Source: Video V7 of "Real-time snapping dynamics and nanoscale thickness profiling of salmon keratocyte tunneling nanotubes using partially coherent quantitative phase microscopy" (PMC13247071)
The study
The authors use label-free quantitative phase microscopy to measure the height and shape over time of tunneling nanotubes (TNTs), which they describe as thin, elongated connections bridging cells, in live keratocytes migrating from Atlantic salmon scales onto silicon wafers (cultured at 12 °C, 2-4 days).

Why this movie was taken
It is one of six time-lapse recordings (V2-V7) used to follow TNTs. No dye or treatment. Single panel; 60x/1.2 NA water objective, 532 nm light. Colour is reconstructed optical phase in radians (bar 4 to -9; background blue, cells cyan to green, yellow and red). Phase depends on thickness and refractive index. Background is not subtracted, so flicker may remain; abrupt colour jumps in thick cell regions are phase-wrapping artefacts. Stated interval 600 ms; the printed clock runs 00:00 to 01:02, without units, probably min:s. Many file frames are duplicates. Scale bar 30 µm.

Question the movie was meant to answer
How do the form and phase (height) of a thin connection between keratocytes behave over the recording?

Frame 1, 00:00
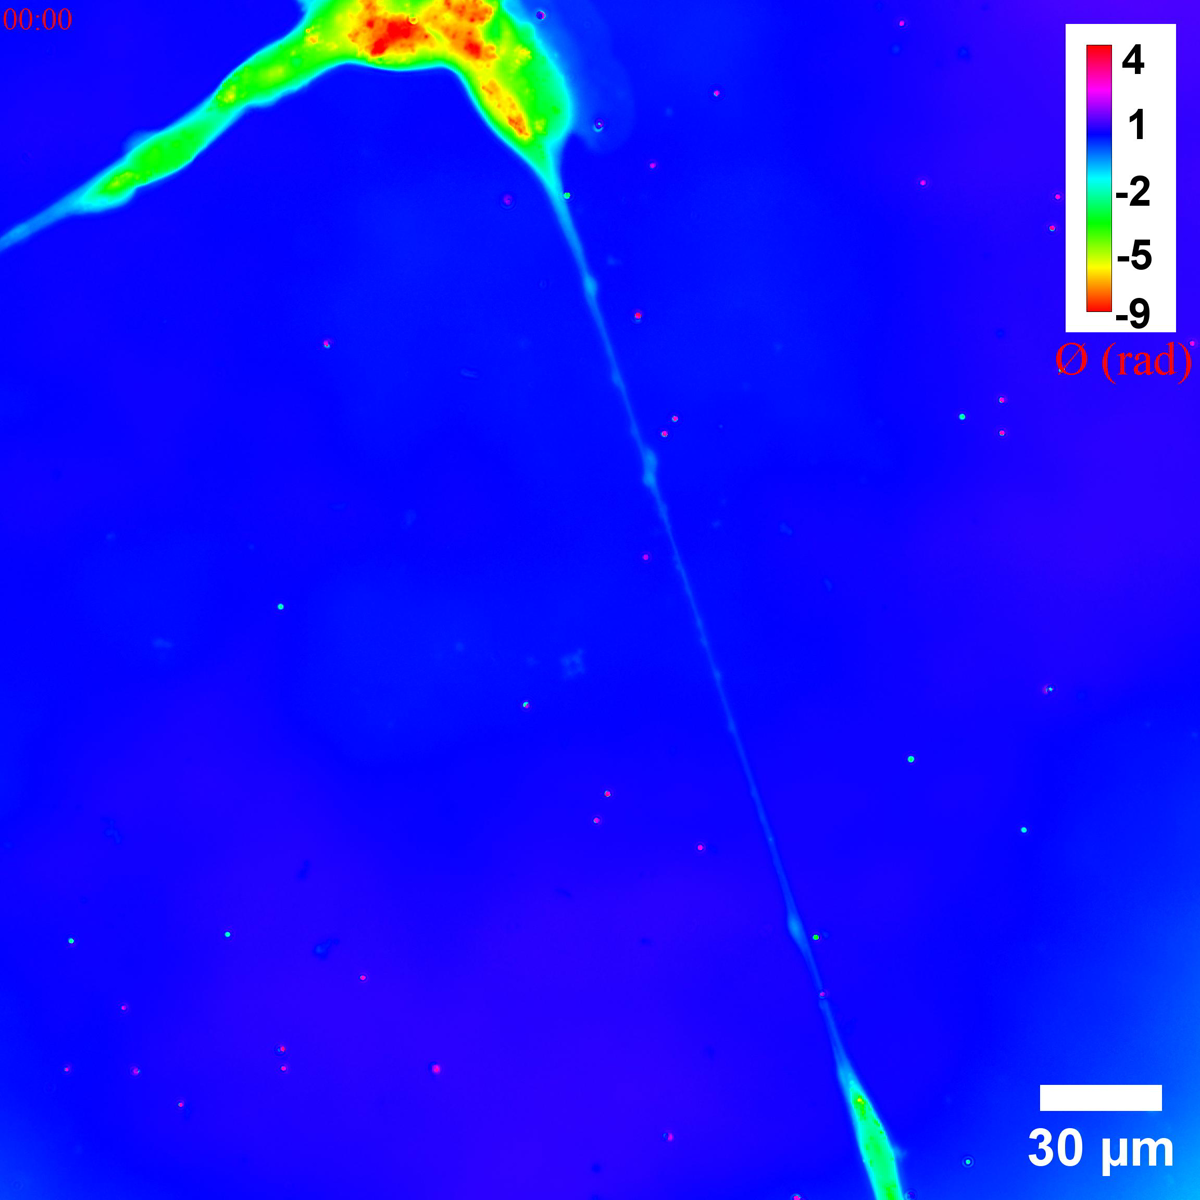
Salmon keratocytes are migratory epithelial cells of the scale that crawl on broad, thin lamellipodia, driven by actin assembly at the front and myosin contraction behind. When cells that touch or have recently separated move apart, they can stay joined by a membrane tether. In other cell types such tunneling nanotubes contain F-actin, sometimes microtubules, and can carry vesicles or organelles. This recording asks whether one such bridge changes shape or height over minutes, using optical phase, which rises in magnitude with thickness and with the density of the contents.

At the start the bridge is intact and apparently under tension. It runs almost straight for roughly 220 µm from the tapered corner of a thick cell body, or small group of cells, to a spindle-shaped cell end. Both ends narrow into it gradually, as expected if cytoplasm and cortex are being drawn out by pulling. The upper cell also extends a second, thicker arm away from the bridge; its spindle-like thickenings leave open that it is another cell joined to the first. A faint thin sheet beside the body is probably lamellipodium. Along the bridge sit several small swellings, the clearest about a third of the way down and near the lower cell. They could be cargo, trapped cytoplasm or membrane beading; one frame cannot separate these, nor show whether the bridge is open-ended.

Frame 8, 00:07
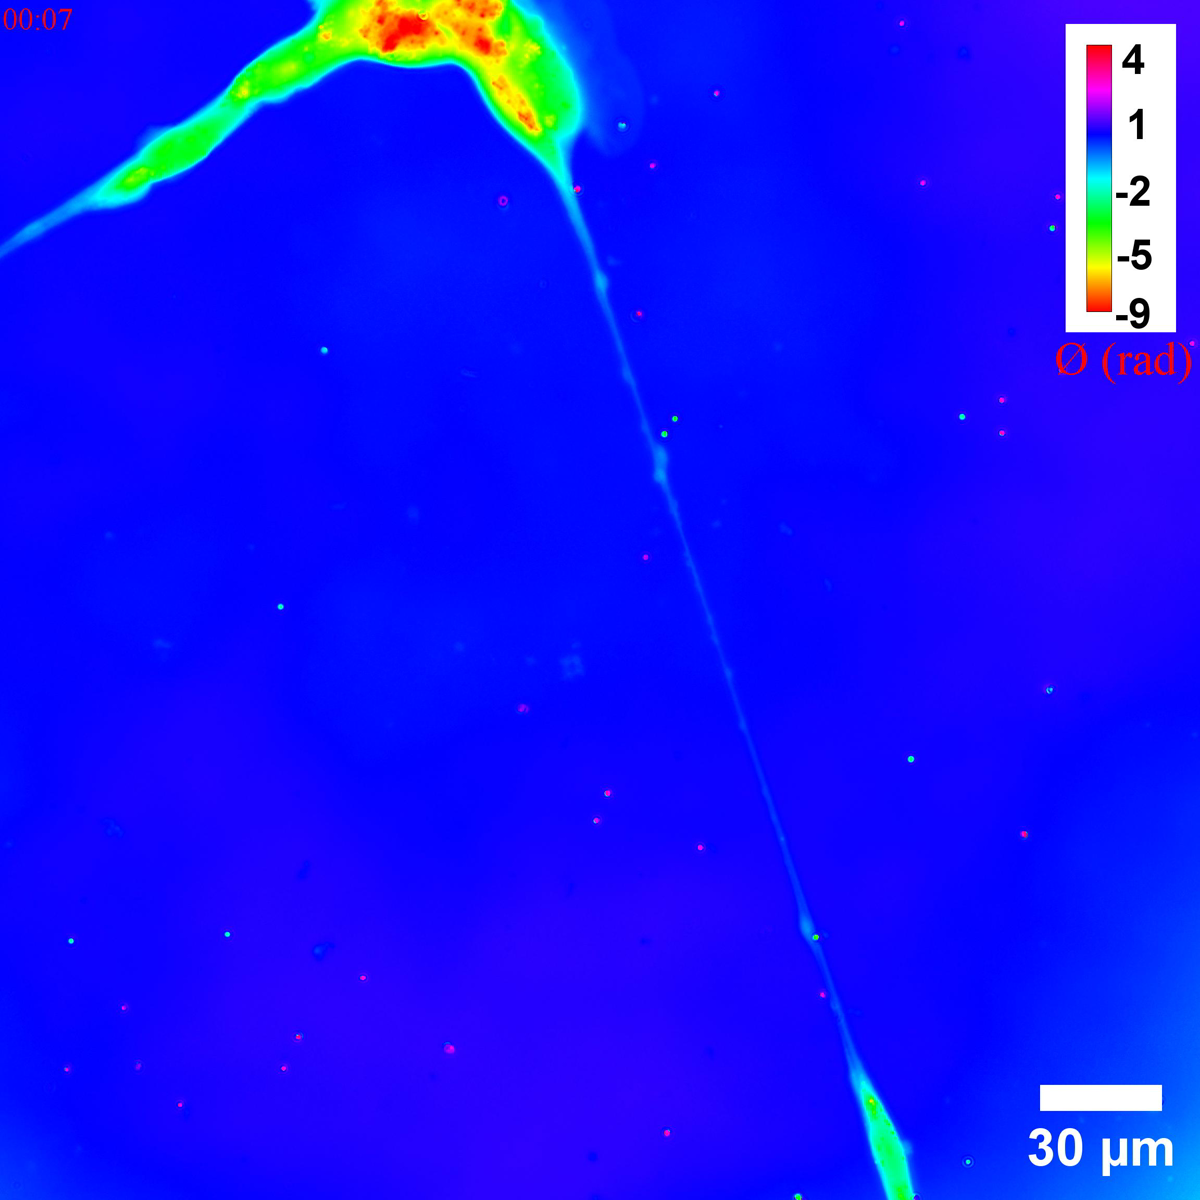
The bridge holds as one continuous, taut strand, and its swellings stay put along it. The bead near the upper cell and the clearest bead keep their 50 µm spacing, and phase along the strand is steady, so no cargo transport along the bridge is evident over these 7 s. Stable beads fit trapped cytoplasm or stationary contents, though slow cargo is not excluded.

Upper cell, side arm, faint sheet, bridge and lower cell all move sideways by 2.5-3 µm, about 0.35 µm/s. Stage drift is unlikely to explain this: about 25 specks stay fixed, and small particles jiggling in the medium, which cannot lie in the optics, do not travel with the cells. The two cells are therefore probably crawling the same way, with the thin sheet on the leading side, and carrying the bridge between them. Being joined, or part of a larger group, could keep them in step.

The swellings near the two cells also end about 1 µm farther apart, roughly 0.6%, because the lower cell moves slightly away along the bridge while the upper swelling holds its place along that line. The thick part of the arm comes about 1 µm closer to the upper body.

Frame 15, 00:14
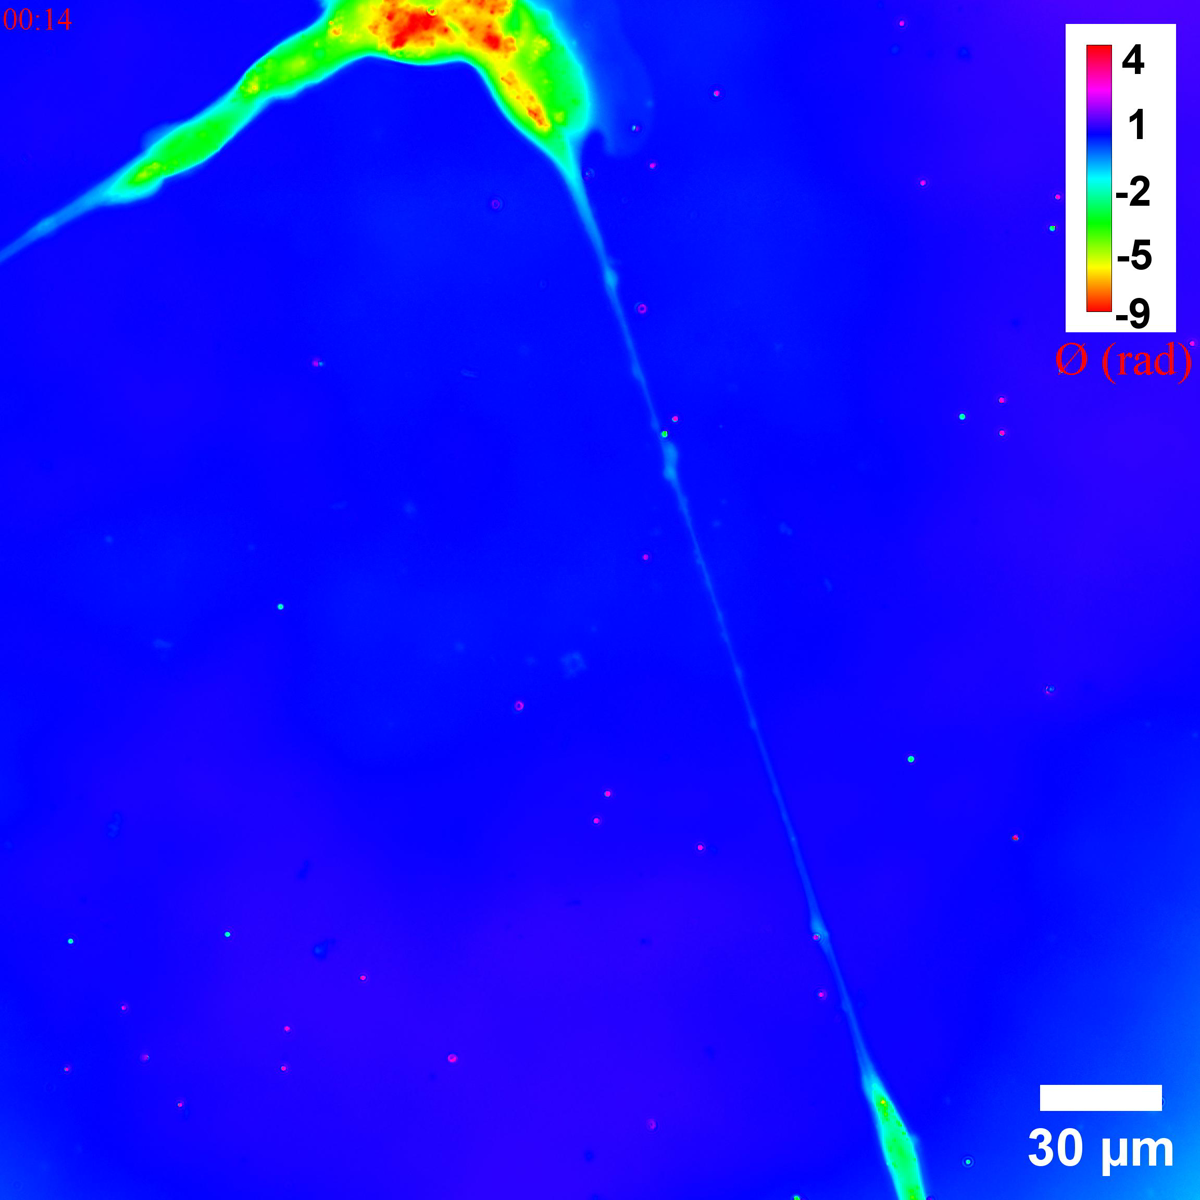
The bridge stays intact and taut and lengthens slightly as its lower cell draws away. The swelling near the upper cell and the one near the lower cell end about 1.2 µm farther apart, bringing the gain since the start to roughly 2 µm, or 1.2%. The upper cell contributes little, since it moves almost at right angles to the bridge. The strand is not stretching evenly: the distance from the upper swelling to the clearest bead is unchanged at 50 µm, and the gain lies below that bead. This fits either a softer, thinner lower part or material fed in there, and no bead is clearly travelling as cargo.

Phase along the strand shows no clear fall. At constant volume, a 1% stretch would thin it by only about 0.5%, far too little to see here.

Both cells and the bridge again move sideways by nearly 3 µm, while most specks stay fixed and the mobile ones wander, several of them the opposite way. That pace, about 0.37 µm/s, is fast for fish keratocytes (0.05-0.25 µm/s for single cells in one study, PMC10449835), yet crawling still fits better than drift.

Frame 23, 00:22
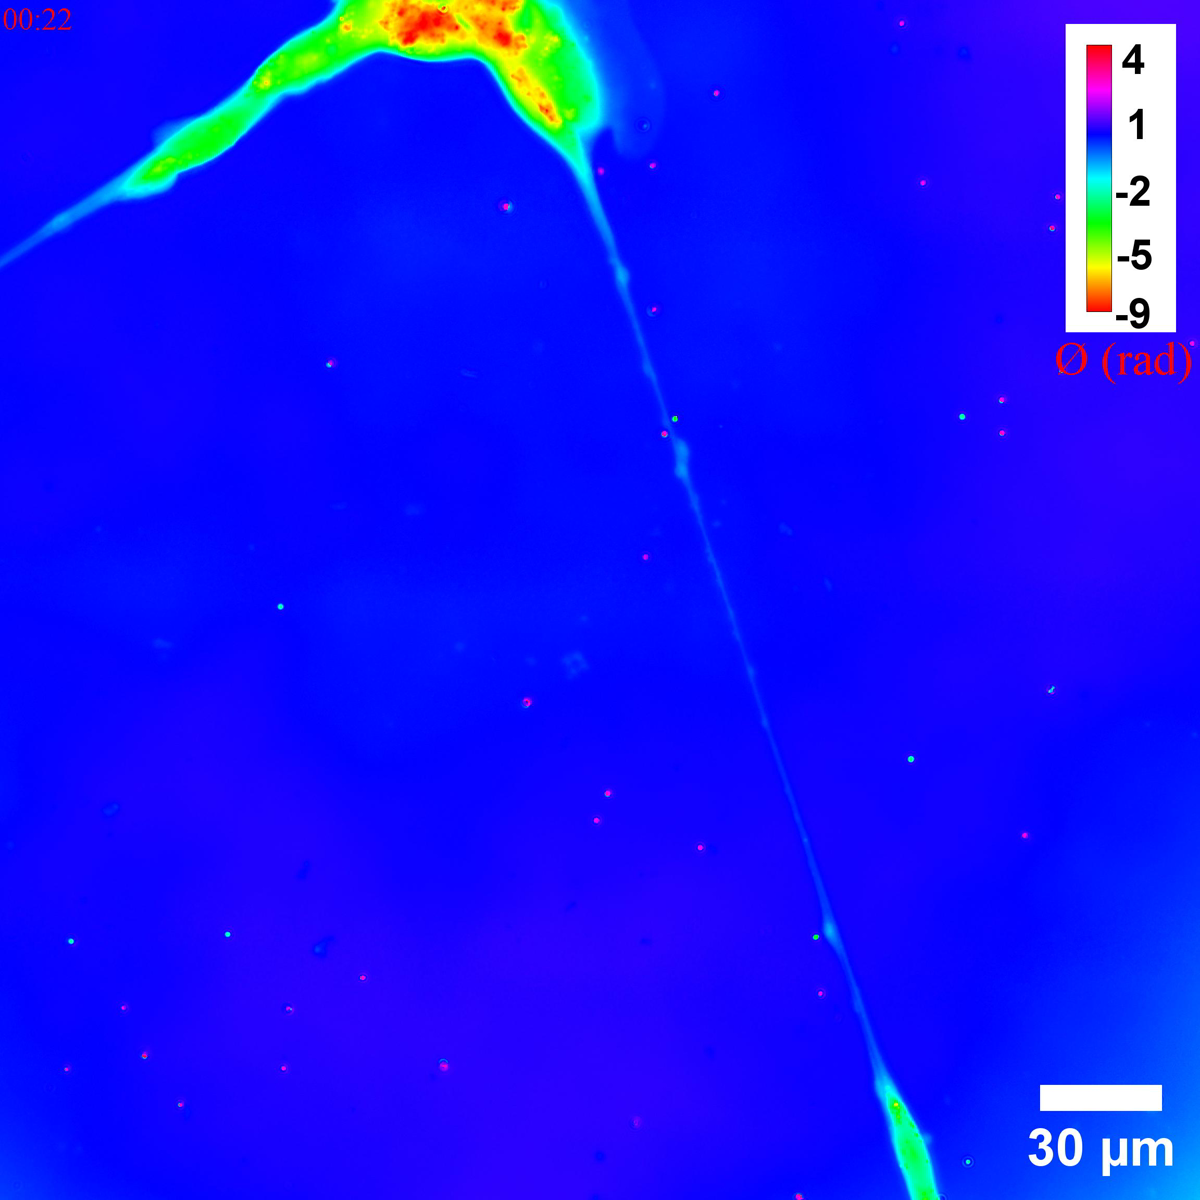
The bridge remains continuous and taut while its two cells edge apart a little more. The swellings near the two cells end about 1.1 µm farther apart, a total of roughly 3 µm or 2%. The lower cell again supplies this: it moves about 1.5 µm away along the bridge, while the upper swelling holds its position along that line. Most of the gain again appears below the clearest bead, so the upper third of the strand resists stretch better, or takes in less new material. There is no net cargo travel, and the strand shows no clear phase drop.

The bridge, both cells and the side arm again move sideways together by about 3 µm. Several suspended particles now move 2-3 µm in the same direction, but they had swayed the other way just before and end within about 1 µm of their starting line, whereas the cells have gone about 8 µm. A brief sway of the medium explains the particles, and crawling remains the better reading of the cells. The thin sheet beside the upper body, probably lamellipodium, keeps pace on the leading side; its edge stays about the same distance ahead of the body, so it is advancing with the cell rather than spreading.

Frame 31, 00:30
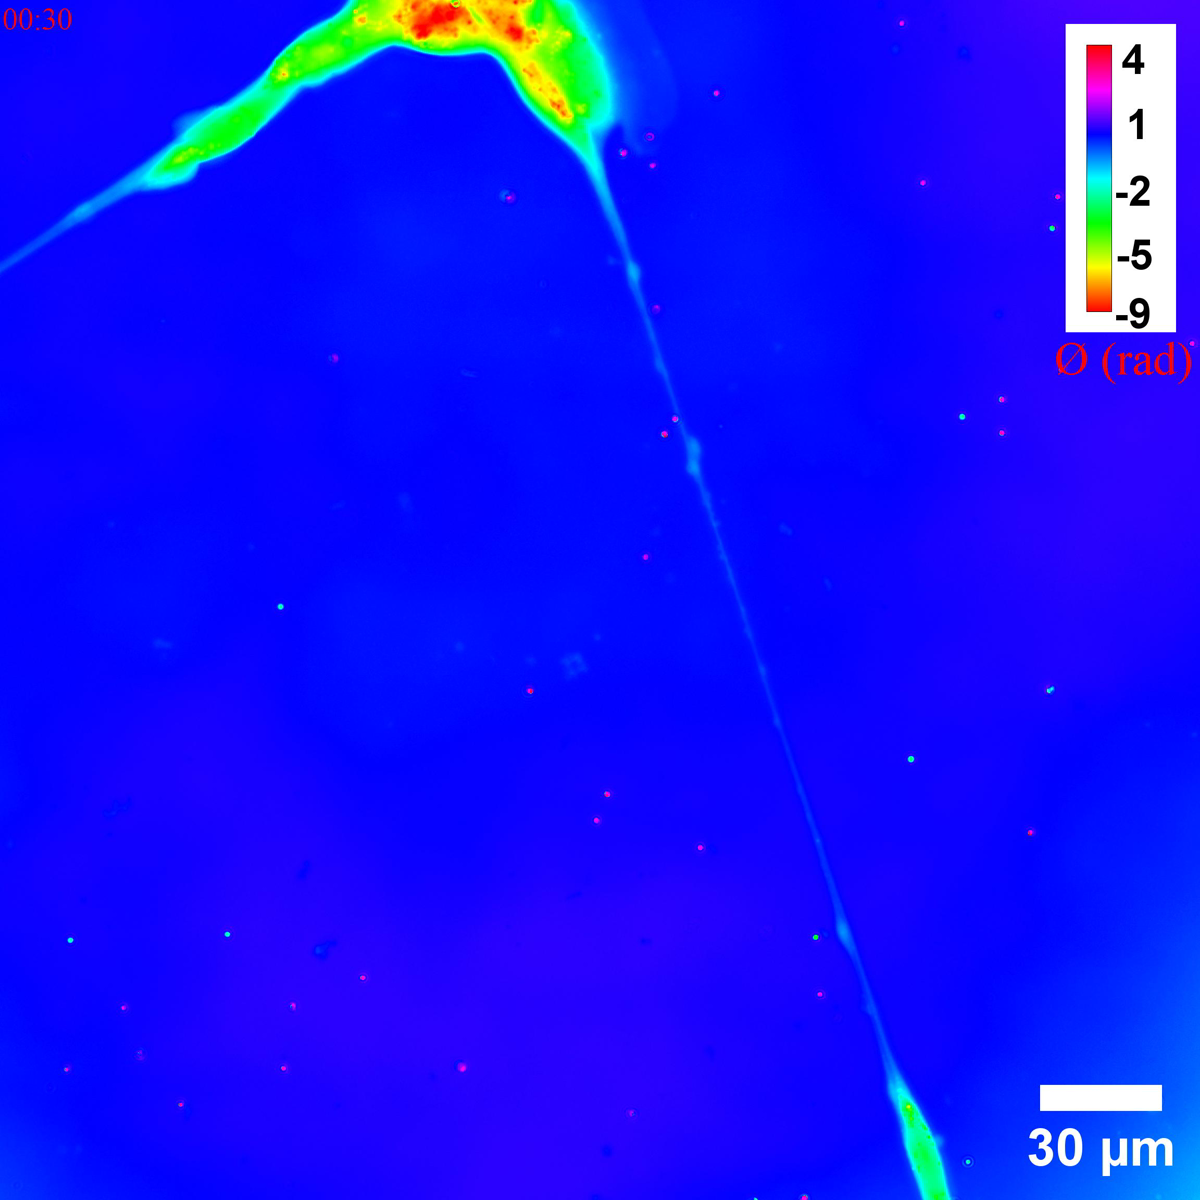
The bridge stays intact and taut and lengthens again, by about 1.3 µm between its end swellings. The lower cell still does the pulling: its end moves about 1.5 µm away along the bridge, while the upper swelling and body barely move along that line. The gain since the start is about 4.6 µm, near 3%, and only 0.5 µm of it lies between the upper swelling and the clearest bead. The lower, thinner part of the strand is therefore yielding most, without visible cargo transport. Phase along the strand shows no clear fall.

Both cells and the bridge move sideways another 3 µm, again with most specks fixed, which fits two cells crawling in step better than drift.

The side arm now shortens distinctly faster. Its thick part comes about 3 µm closer to the upper body, compared with about 1 µm in each earlier interval. Actomyosin contraction is the probable cause, as in the retracting rear of a crawling cell; if the arm is a second cell, it may instead be catching up with the first.

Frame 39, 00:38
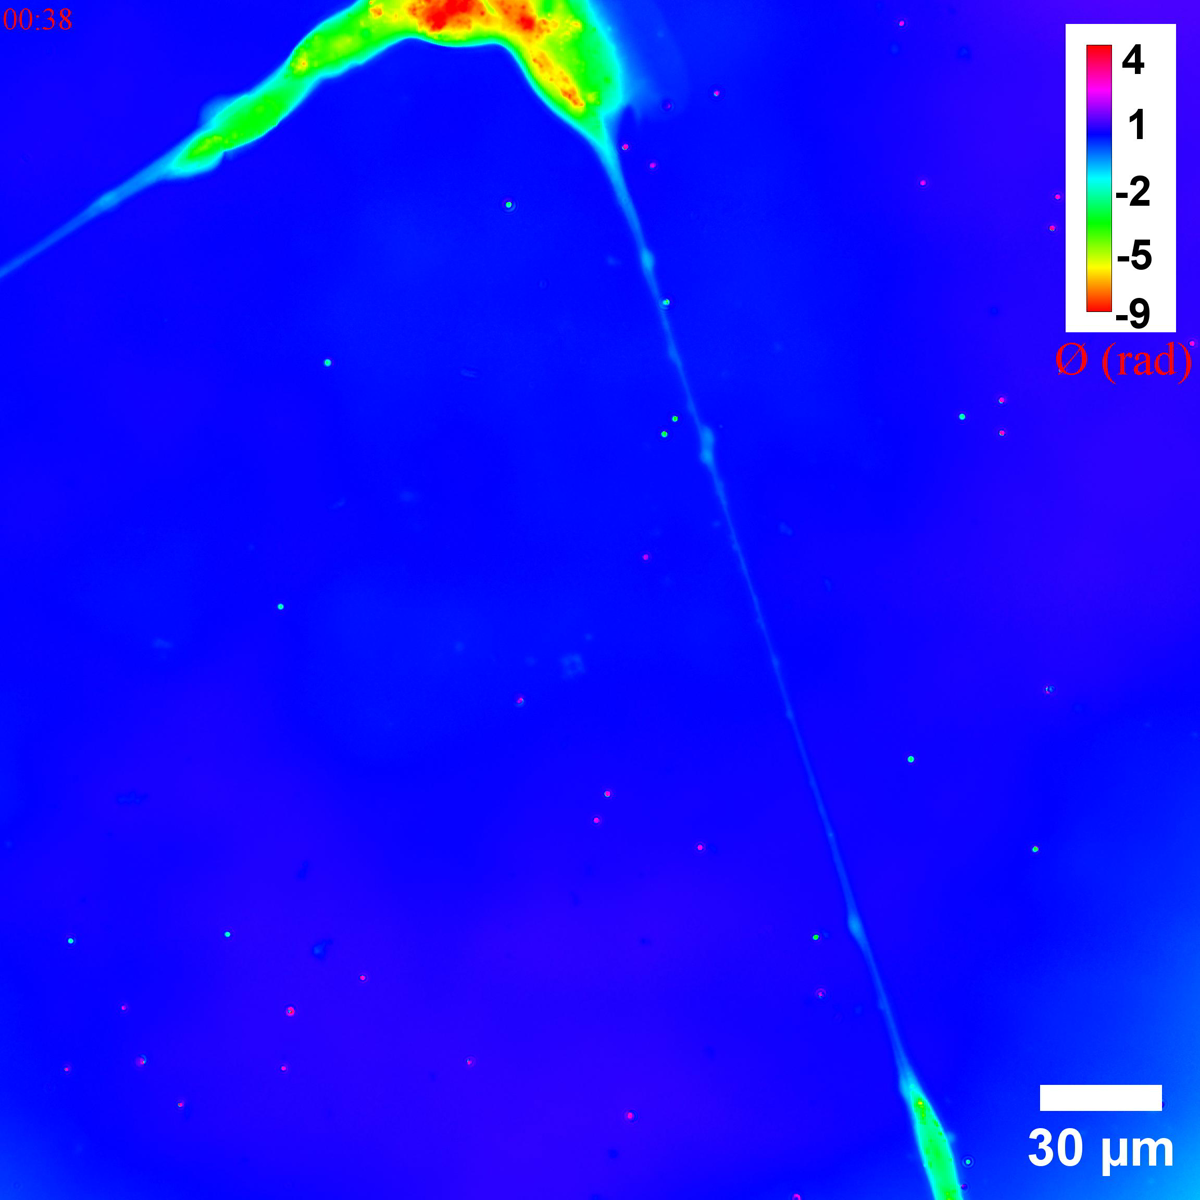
The upper cell now begins to pull along the bridge while drawing in its side arm, and the bridge stretches without breaking. Until now the upper swelling held its place along the strand; in these 8 s it moves about 1.8 µm away from the lower cell. The thick part of the arm comes another 3 µm closer to the body, probably by actomyosin contraction.

The swellings near the two cells end about 1 µm farther apart. The lower swelling follows partway toward the upper cell, so some of the pull is passed down the strand and begins to draw out the lower cell's tapered root. Summed over the recording, the gain is about 5.6 µm, or 3.3%. It is concentrated in two thin stretches below the clearest bead, while the upper third has gained only about 1%. No cargo travel is evident and phase shows no clear drop.

The sideways movement is also faster here, about 4 µm for the upper swelling and 3 µm for the lower. Unequal motion, fixed specks and particles that do not follow all point to the cells crawling rather than to drift.

